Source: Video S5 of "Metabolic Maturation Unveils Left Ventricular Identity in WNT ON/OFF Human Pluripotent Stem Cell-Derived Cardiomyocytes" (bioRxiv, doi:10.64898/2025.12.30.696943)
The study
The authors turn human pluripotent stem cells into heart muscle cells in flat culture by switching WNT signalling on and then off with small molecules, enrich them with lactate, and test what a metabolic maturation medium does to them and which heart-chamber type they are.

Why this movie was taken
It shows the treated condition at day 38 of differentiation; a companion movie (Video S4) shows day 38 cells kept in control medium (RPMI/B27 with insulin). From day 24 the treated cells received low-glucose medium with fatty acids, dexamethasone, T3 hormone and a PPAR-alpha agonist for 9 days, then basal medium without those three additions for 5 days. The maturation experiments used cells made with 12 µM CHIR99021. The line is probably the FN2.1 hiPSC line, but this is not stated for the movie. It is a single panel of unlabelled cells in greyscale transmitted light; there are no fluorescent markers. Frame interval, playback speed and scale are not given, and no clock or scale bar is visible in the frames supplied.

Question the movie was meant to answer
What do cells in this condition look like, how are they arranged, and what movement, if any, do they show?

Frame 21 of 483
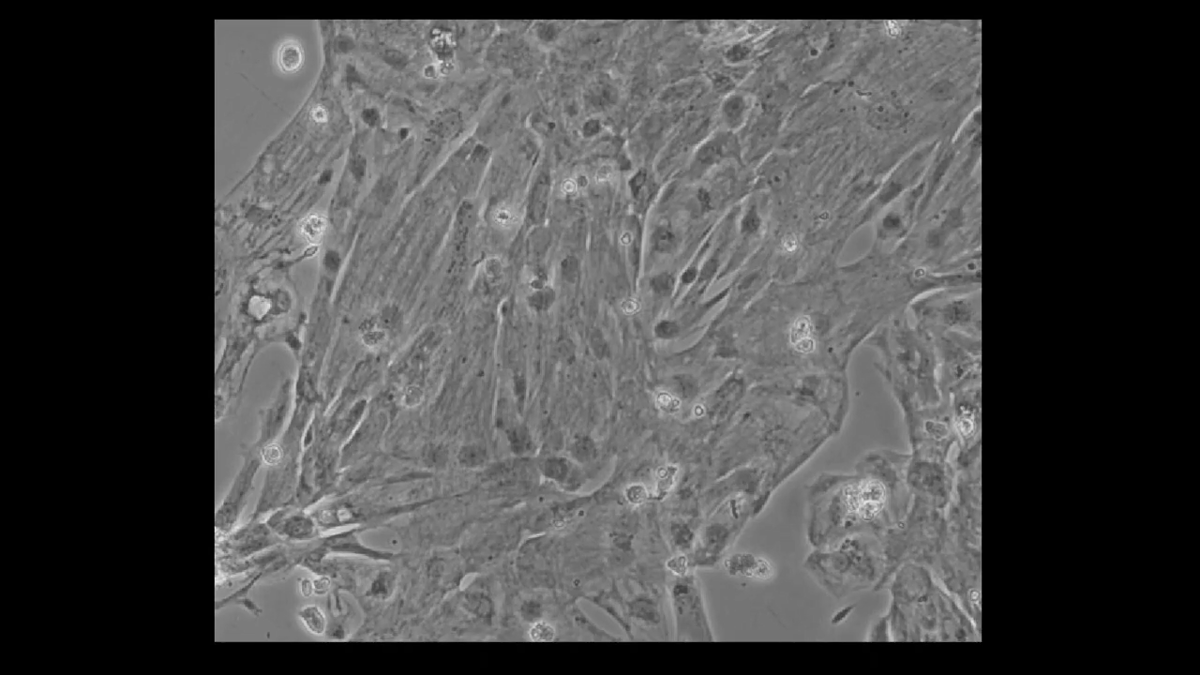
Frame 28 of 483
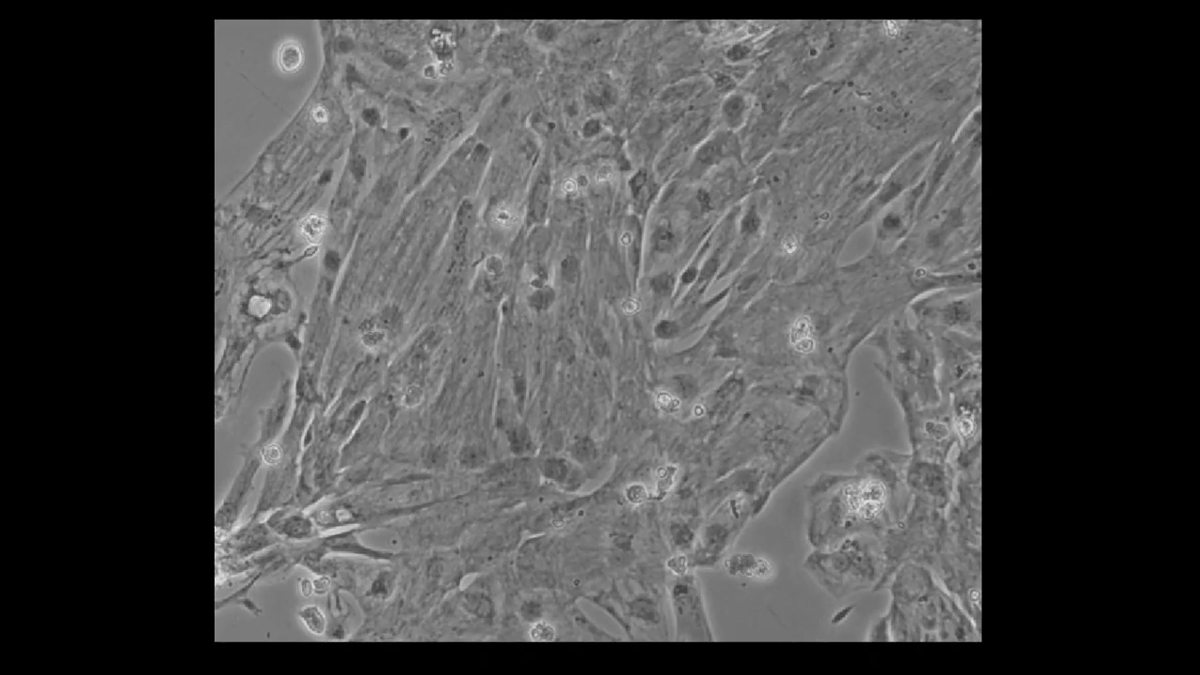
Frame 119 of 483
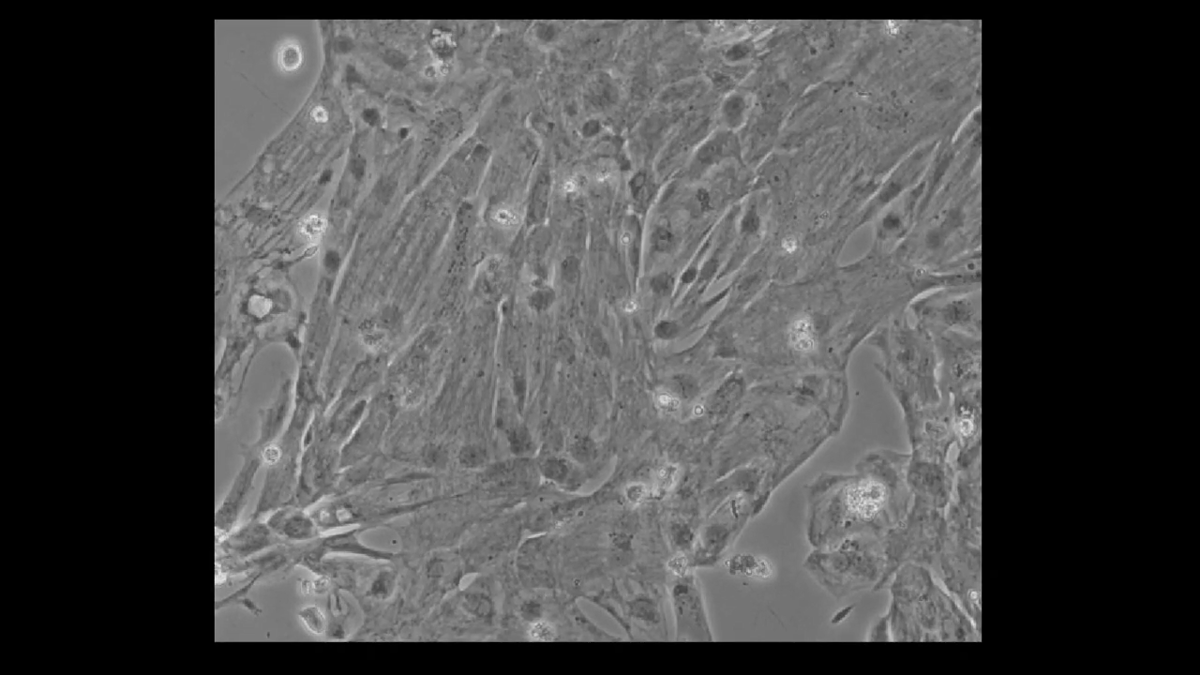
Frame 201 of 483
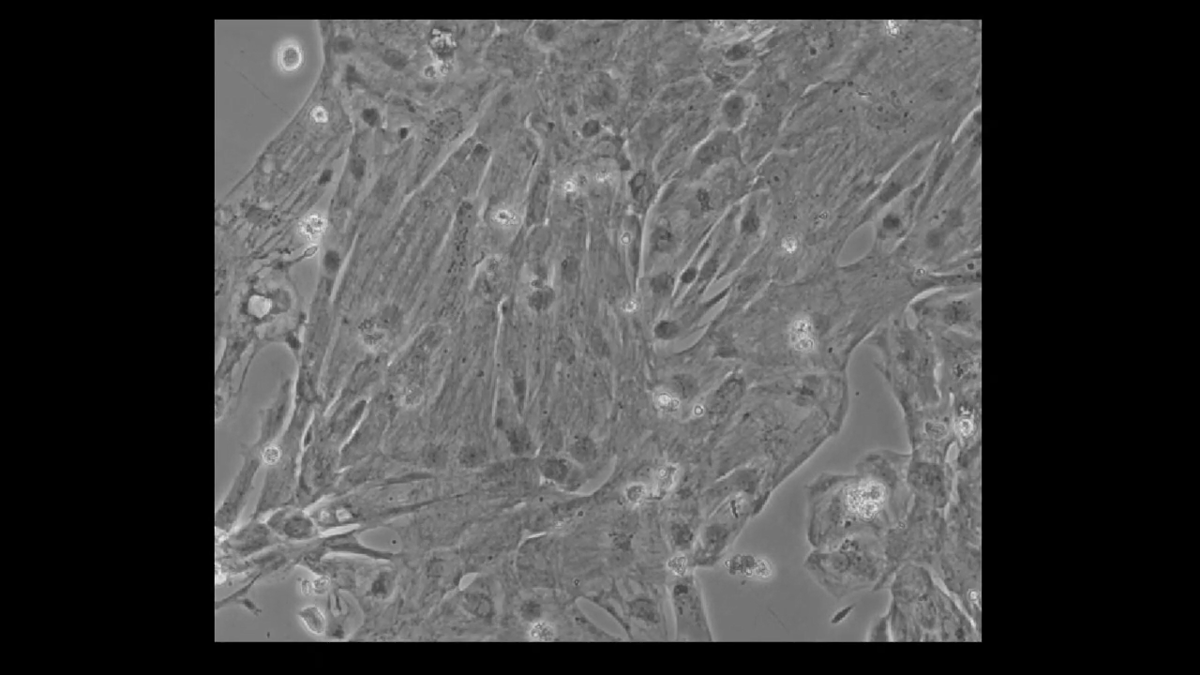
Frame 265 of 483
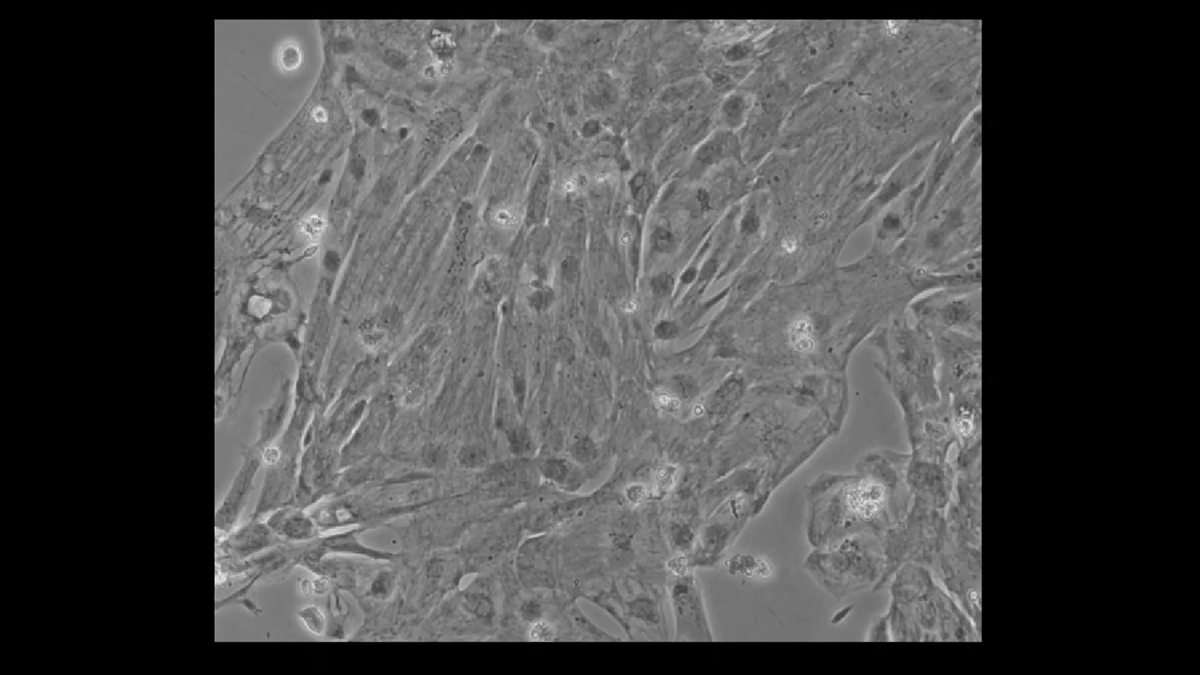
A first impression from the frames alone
The patch is stretched past its resting length in every beat while its neighbours are still displaced. Frame-by-frame notes record the same order in each beat: nearly simultaneous onset, patch shortening for roughly eight frames, then lengthening beyond rest while other regions are still displaced. Fixed order with common onset suggests stable differences in contraction duration within one coupled sheet. Passive stretch by longer-contracting neighbours is the simplest inference. Alternatives are a stiffness difference, tilt of the patch, or a second active event in the neighbours such as an aftercontraction. Stretching a just-relaxed myocyte could also feed back on its calcium or membrane potential, which is speculative.

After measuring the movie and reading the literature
Heart-cell patch shortens, then overstretches each beat
In one field of lab-grown heart cells, an aligned patch shortens by about 0.7% and is then 0.4-0.55% longer than at rest in every beat measured (16 of 16 by one tracker, 17 of 17 by another), while cells in line with it become shorter than rest; that those cells are pulling on the patch is inferred, not shown.

The cause is untested: the movie has no calcium, voltage or force record, and nothing was cut. What follows separates what is seen from what is inferred, for one field.

Seen: the central aligned patch shortens by about 1.5 px over 219 px (0.67%) and is then longer than its resting length by 0.84 px (0.38%) nine frames after onset, settling by about frame 18. The overshoot is present in 16 of 16 beats, against rest noise of 0.012 px. A second tracker finds it in 17 of 17 beats and puts it at 0.55%; both recover synthetic strains to within about 10%, and contrast is at baseline while the patch is overlong. So the size is uncertain, the sign is not.

In line with the patch, the segment above and the lowest segment go from longer than rest to shorter than rest in 16 of 16 beats. The segment directly below does so in only 10 of 16. Adjoining segments share an endpoint with the patch, so their mirror motion is partly geometry; but the lowest segment does not, and it mirrors the patch with a correlation of -0.94, while the 450 px line as a whole changes by no more than 0.21 px. Most moving pixels start within two frames of one another, yet fall below half their peak between frames 6 and 12.

Inferred: a tug-of-war in which the patch loses force first and longer-contracting cells stretch it (about 70%). Without appreciable inertia, recoil alone should not take it past rest (established mechanics). A late second contraction of the flanks remains possible (about 15%): most of their shortening falls after frame 5. Unequal strength rather than unequal duration also remains open.

The first reader's picture needs correcting. The patch is not special: of 189 equally long parallel segments that shorten, 84 also end up overlong in at least 15 of 16 beats (overlapping segments). The slender bundles and the strip across the gap reverse as well. The field is a mosaic.

The control movie shows reversal in small zones in 4 of 4 beats, over 2-6% of the most-moving area against 27-46% here. One field each cannot assign this to the medium.

The source paper plots only field-averaged speed (Fig 3F); Figs 4, 5 and S4 show no motion. The nearest paper, PMC9299844, already reports fixed multiphasic regional contraction on rigid dishes and models cells stretching one another. What is added is signed strain past rest in one maturation-medium field, and a caution that averaged relaxation speed may include pulling between regions.

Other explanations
1. Second active event in the flanks (aftercontraction): about 15%. For: most flank shortening is late. Against: some late regions show one single-signed displacement from the common onset, and flank and patch change sign together, median lag 0.15 frame or less, though this is partly shared geometry. Not excluded.
2. Equal contraction times but unequal strength or length-tension yield, as modelled in PMC9299844: a variant of the tug-of-war; it cannot be told from unequal duration here, and I give it about 30 of the 70%.
3. Tilt, focus or out-of-plane motion: about 5%. Against: contrast at baseline during overshoot, alternating strain along one line.
4. Tracking or codec artefact: under 3%. Two trackers, synthetic controls, 16-17 beats.
5. Rigid displacement: excluded by end-to-end length change.
6. Stiffness or adhesion differences: may shape where motion goes but do not alone drive the patch past rest; untested.

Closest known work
Nearest: PMC9299844 (opened in passages). hiPSC-cardiomyocyte monolayers on glass or plastic show multiphasic regional contraction beside simple twitches, an average profile constant from beat to beat, identical action potentials and variable contraction duration; nearly abolished on detachment and absent on soft gel. Its model has cells shortening while adjacent ones stretch, then roles changing within the beat. Same: rigid dish, fixed pattern, reciprocal motion. Differs: motion in grid squares; signed strain of an identified patch past rest was not seen in the passages read.
PMC13574337 (opened in passages): sarcomeres in single hiPSC-cardiomyocytes compete in a tug-of-war and overextend past rest, often at the end of contraction, more on stiff gel. Differs: sarcomere scale, largely stochastic on soft gels and increasingly static on stiffer ones; whole myofibrils never exceeded rest.
Abstracts only: PMC10716988, early shortening then rebound stretch in early-activated ventricular wall, where the cause is activation delay; PMC7511828, order of motion vectors in hiPSC-cardiomyocyte sheets.
Left as new: signed axial strain past rest, in every beat, in one maturation-medium field.

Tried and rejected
Artefact tests that did not remove the effect: second tracker, per-beat rest reference, synthetic strain including zero, contrast and brightness; quiet background corner. 'The patch is special' rejected by test segments over the field. 'Only the patch reverses' rejected. 'Absent in control' rejected. Using the mirror image of adjoining segments as independent proof of pulling was dropped, because they share endpoints; the non-adjoining segment and the whole-line length were used instead. Phase correlation failed on a library version. A search for coupled weak/strong myocytes found nothing close. Calcium or voltage feedback is not testable.

